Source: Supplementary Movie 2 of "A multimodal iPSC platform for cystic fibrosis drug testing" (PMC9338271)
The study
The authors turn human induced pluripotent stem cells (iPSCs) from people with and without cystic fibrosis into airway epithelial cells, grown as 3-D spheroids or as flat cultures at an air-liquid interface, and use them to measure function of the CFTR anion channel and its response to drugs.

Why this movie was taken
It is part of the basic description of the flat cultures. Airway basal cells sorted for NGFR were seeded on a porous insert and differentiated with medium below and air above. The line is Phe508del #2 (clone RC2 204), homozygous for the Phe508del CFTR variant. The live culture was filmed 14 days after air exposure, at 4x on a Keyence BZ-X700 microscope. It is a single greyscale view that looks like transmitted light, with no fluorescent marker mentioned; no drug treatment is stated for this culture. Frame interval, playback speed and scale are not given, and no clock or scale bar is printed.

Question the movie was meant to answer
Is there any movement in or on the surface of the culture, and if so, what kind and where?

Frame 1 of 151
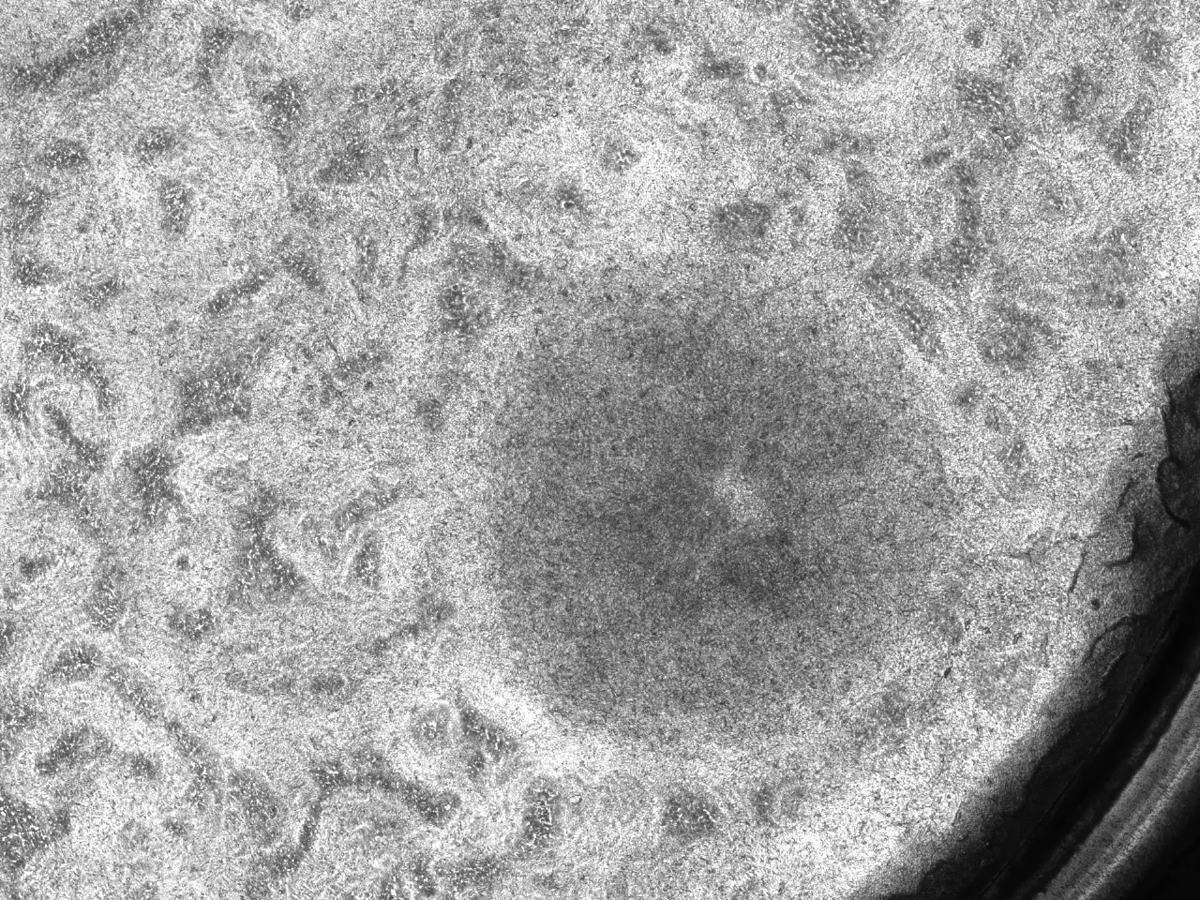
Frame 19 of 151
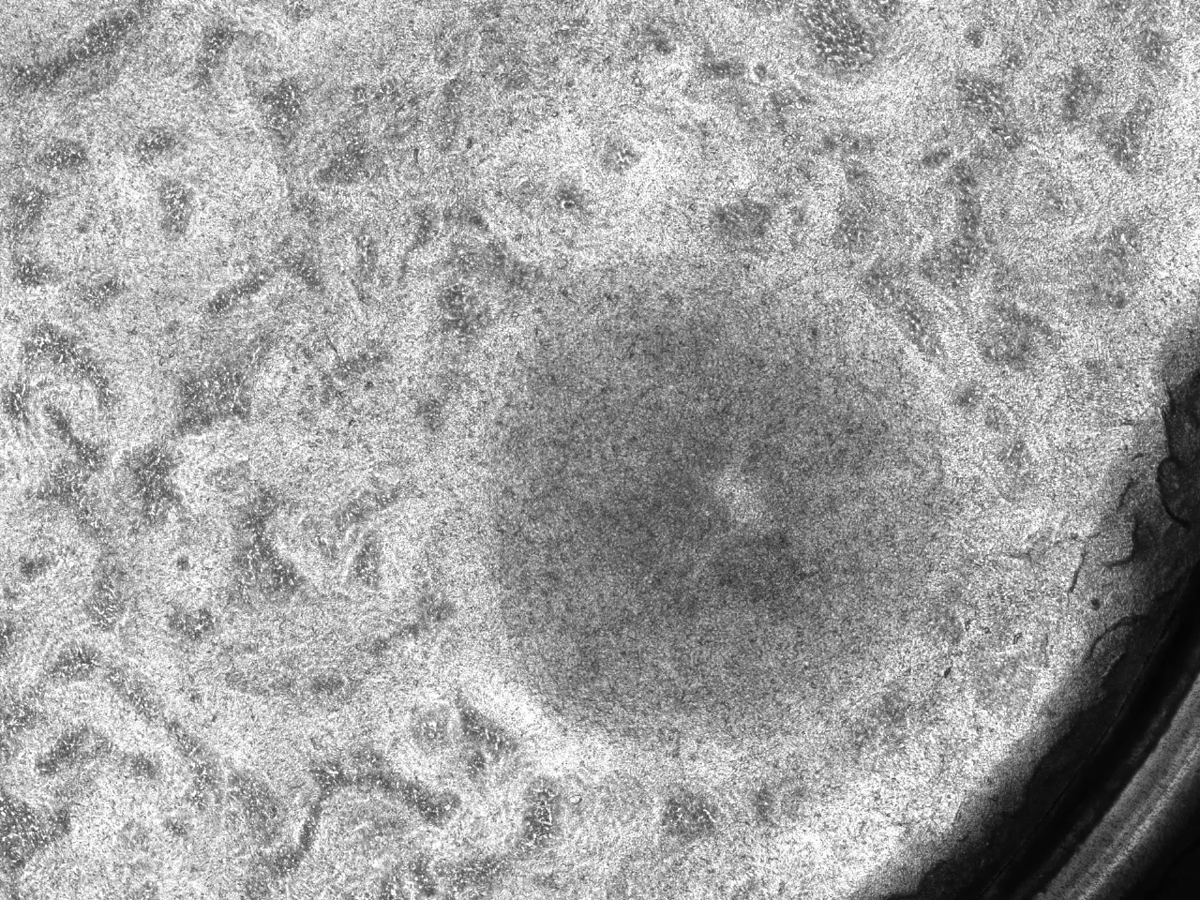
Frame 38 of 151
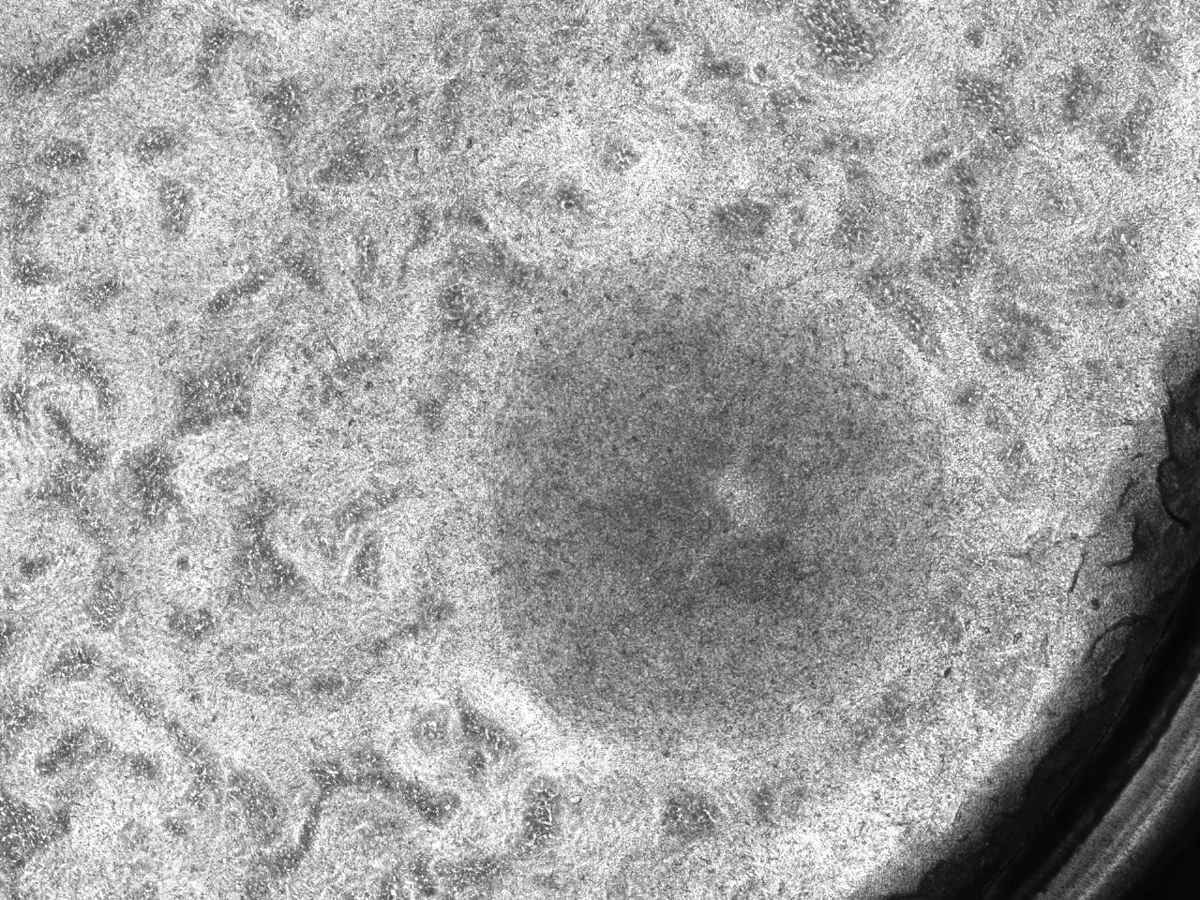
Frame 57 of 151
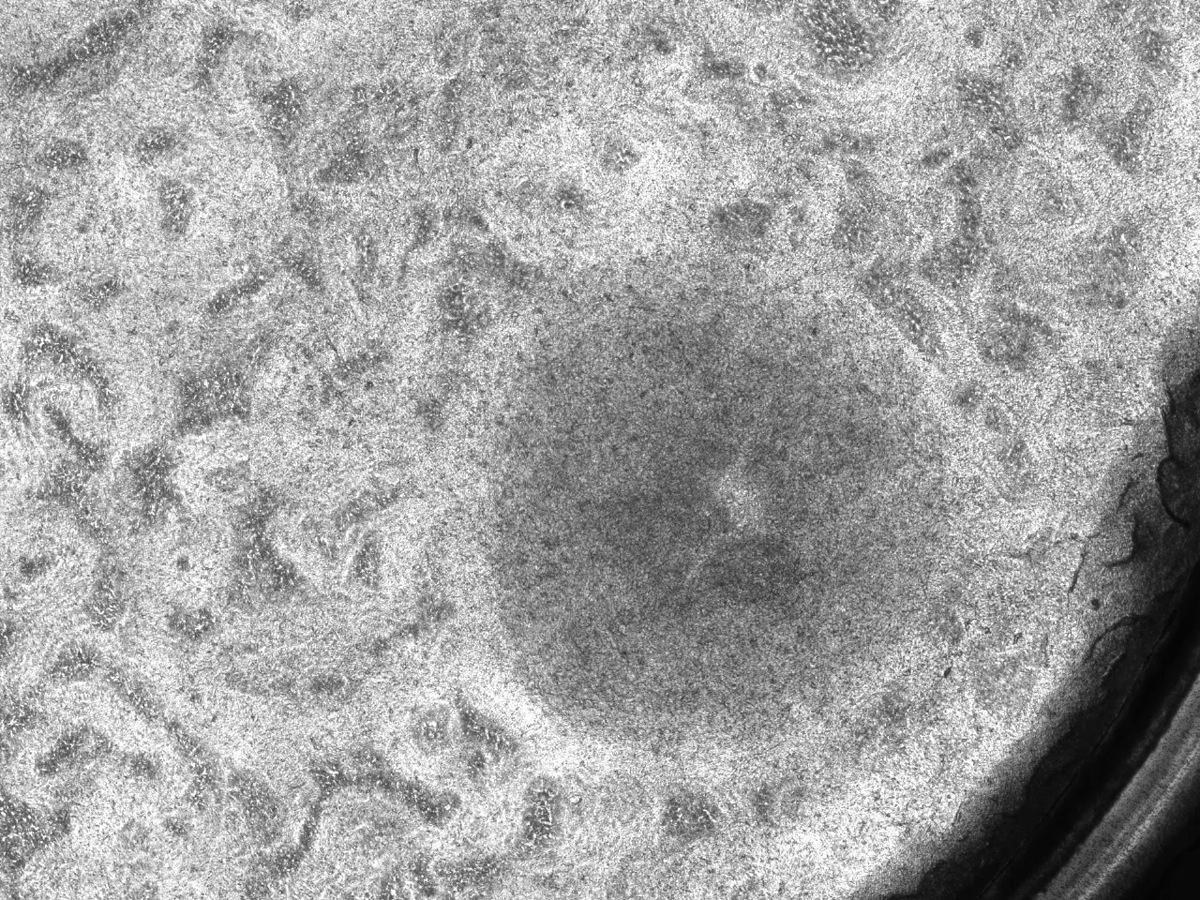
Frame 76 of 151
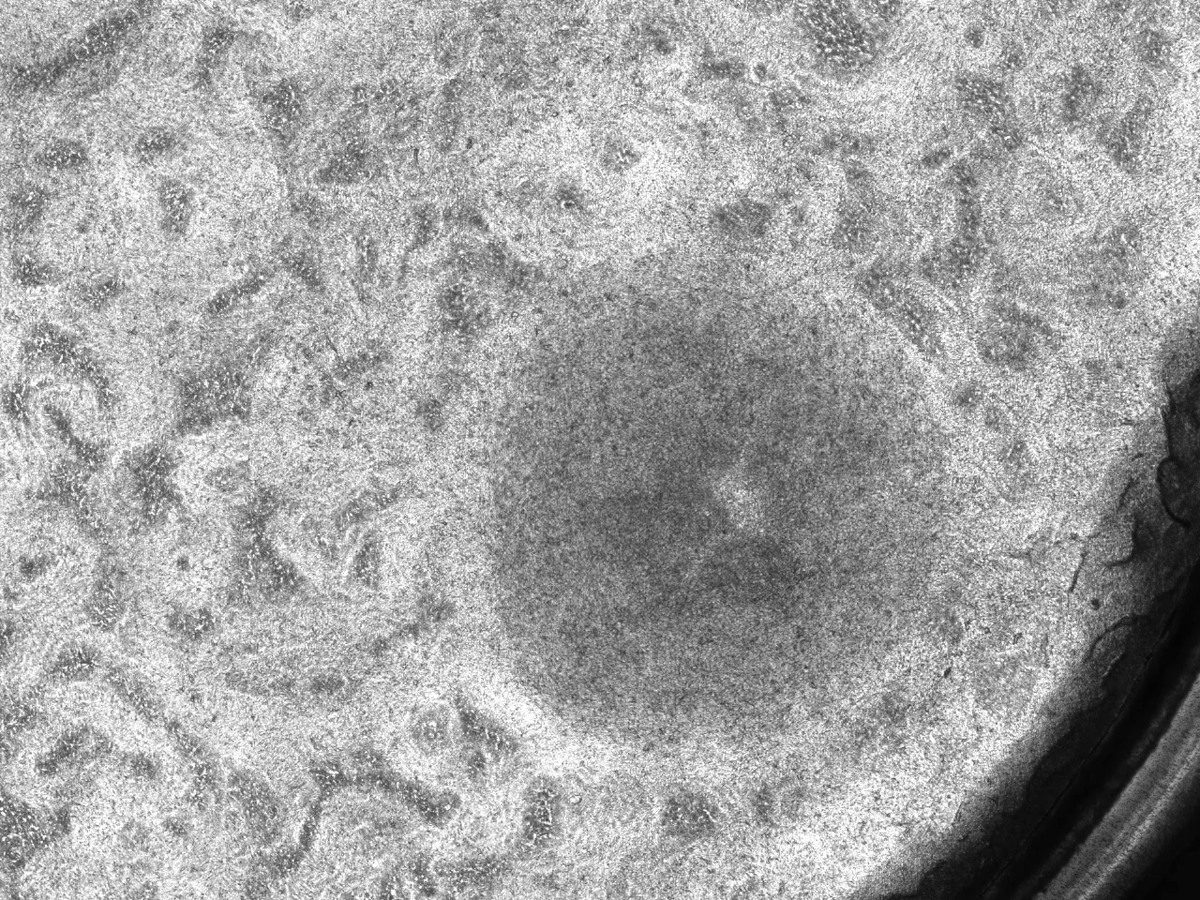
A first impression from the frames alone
The disc turns about 17 degrees, but its slightly non-circular outline does not turn with it. Frames: specks inside the zone rotate about 17.6 degrees as one body, while the zone's edge, which is somewhat flattened in places and has a bright crescent on one side, stays fixed. Inference: a free solid raft would carry its uneven outline round with it. A fixed outline suggests that the boundary belongs to the tissue or to a liquid meniscus (a shallow basin, a patch edge, a lens of fluid) and that the gel slips or deforms in a thin layer at the rim. This separates two ideas the notes left together: edge of the mucus, or edge of the place that holds it.

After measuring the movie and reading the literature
Rotating mucus raft reshapes to a fixed outline
In one filmed culture, a mucus raft turning slowly on airway cells is not rigid: its small edge bumps ride round with it, but it is squeezed and stretched well into its body so that its lopsided overall outline stays fixed over the tissue.

The movie shows a dark round zone on a living airway culture homozygous for Phe508del, which the authors call a mucus hurricane. The first reader saw that it turns while its uneven outline does not, and inferred a boundary belonging to the tissue, with the gel slipping or deforming in a thin rim layer. Everything below is one disc, filmed for under one-twentieth of a turn; no other movie can test it, and no height section or cilia map exists.

Once the stationary tissue seen through the disc is subtracted, rotation is clear: clockwise, close to the same angle at all radii, 17-18 degrees in all. The edge has two kinds of unevenness. Its broad form departs from a circle by -19 to +16 pixels on a radius of 249, and stays put in 3 of 3 later windows, within 1 degree, while the disc turns about 13. Its fine bumps, about 3 pixels, move with the specks in 6 of 6 window pairs. The reader is right about the broad outline and wrong about the detail: the visible edge is the mucus's own, not a window over a larger sheet.

A cohesive body can carry its edge yet keep a fixed lopsided shape only by deforming. Specks move outwards where the outline bulges and inwards where it narrows, with about 0.80 of the motion needed near the rim and 0.77 at 0.6 of the radius. Taking the outline from the other half of the movie, 9 of 9 frame pairs agree, and 53, 51 and 47 of 56 sectors follow it at 0.94, 0.8 and 0.6 of the radius. Specks also turn more slowly where the raft is wide. Simulated rigid discs give zero; a conforming one gives nearly one. Image matching agrees, though even the conforming match fades late on. Nearer the centre the effect is weak. So deformation is not confined to the rim; sliding is, within about 4-8 pixels.

What fixes the outline is open. Tissue just outside is brighter where the disc bulges, but this fades by 40-70 pixels, and cilia beating along a non-circular path would do the same. A fixed optical warp is unlikely but not excluded by motion alone. Elastic recovery was not seen.

The source reports only that hurricanes occur and turn slowly. The nearest paper opened describes swirls over ciliary domains with mucus often acting as a rigid body; a model treats them as axisymmetric. The deformation is what remains new, with older CF papers unread. A full turn, beads and height sections would decide the cause.

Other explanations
1. Rigid raft carrying its outline: against, broad outline moved 1 deg or less while the disc turned about 13 deg; control slope about 0 vs 0.76-0.80 measured. Below 0.02.
2. Rigid disc seen through a fixed window: predicts circular speck paths and no moving bumps; both fail. 0.03.
3. Slip or deformation only in a thin rim layer (first reader): sliding at the edge is supported, moving texture ending within about 4-8 px; confinement of deformation is not, since 47 of 56 sectors still follow the outline at 0.6R. 0.05 as stated.
4. Cilia beating along a fixed non-circular path steer the gel, with no physical wall: fits all motion data equally; cilia direction cannot be resolved here. About 0.4; a variant of the best explanation.
5. Optical distortion (curved liquid surface bending the image of a rigid disc): would also be lab-fixed and could not be excluded by motion alone, since any fixed warp of a rigid turn looks like this. Against: many pixels of smooth displacement following the outline to 0.6R from a thin layer; the turning speed tends towards area conservation, which a warp need not give. 0.06.
6. Wrong centre or drift: m=0,1 terms removed, effect unchanged; outside texture moves about 0 px. Below 0.01.
7. Compression or repeated frames: cannot make the same outline-shaped pattern early and late. Below 0.01.

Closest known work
PMC5799192 (Khelloufi 2018; passages read), nearest: human bronchial cultures have circular ciliary domains in the epithelium with mucus swirls over them; in many cases mucus has constant angular velocity and 'behaves like a rigid body', moved 'without undergoing shearing forces'; it cites older CF cultures with mucus turning as a rigid disc. Same: near-constant angular speed, local swirl over the tissue. LEFT AS NEW: a lab-fixed non-circular outline with carried fine edge, and measured in-plane deformation of a near-rigid swirl (one disc).
PMC7242329 (Gsell 2020; passages read): model of swirls; viscous mucus spreads forcing towards a solid limit; no rim or outline measurement seen.
PMC4975472 (2016; passages read): axisymmetric viscoelastic model; localized hurricanes 'routinely observed'; no angular dependence by construction.
PMC13635642 (opened): no match for vortex, rotation, swirl, circular or rigid.
Other hits seen as titles and openings only. The older CF rotating-mucus papers were not read.

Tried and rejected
Block tracking without subtracting stationary tissue saw almost no motion inside the disc; its rotation fit is discarded. Texture comparison along the rim on unsubtracted images was dominated by static tissue (static r 0.55-0.71 inside the disc) and showed carried texture only weakly (r 0.08-0.18). Raw contour correlation mixes broad and fine relief and gave misleading lags (1.0 deg at r 0.82); splitting the scales resolved it. Centre error, drift, fixed mask and rigid bumpy disc rejected with controls. Claim of deformation right to the centre not kept: 40 of 56 sectors and p 0.03-0.12 at 0.3R. No physical scale or speed given.

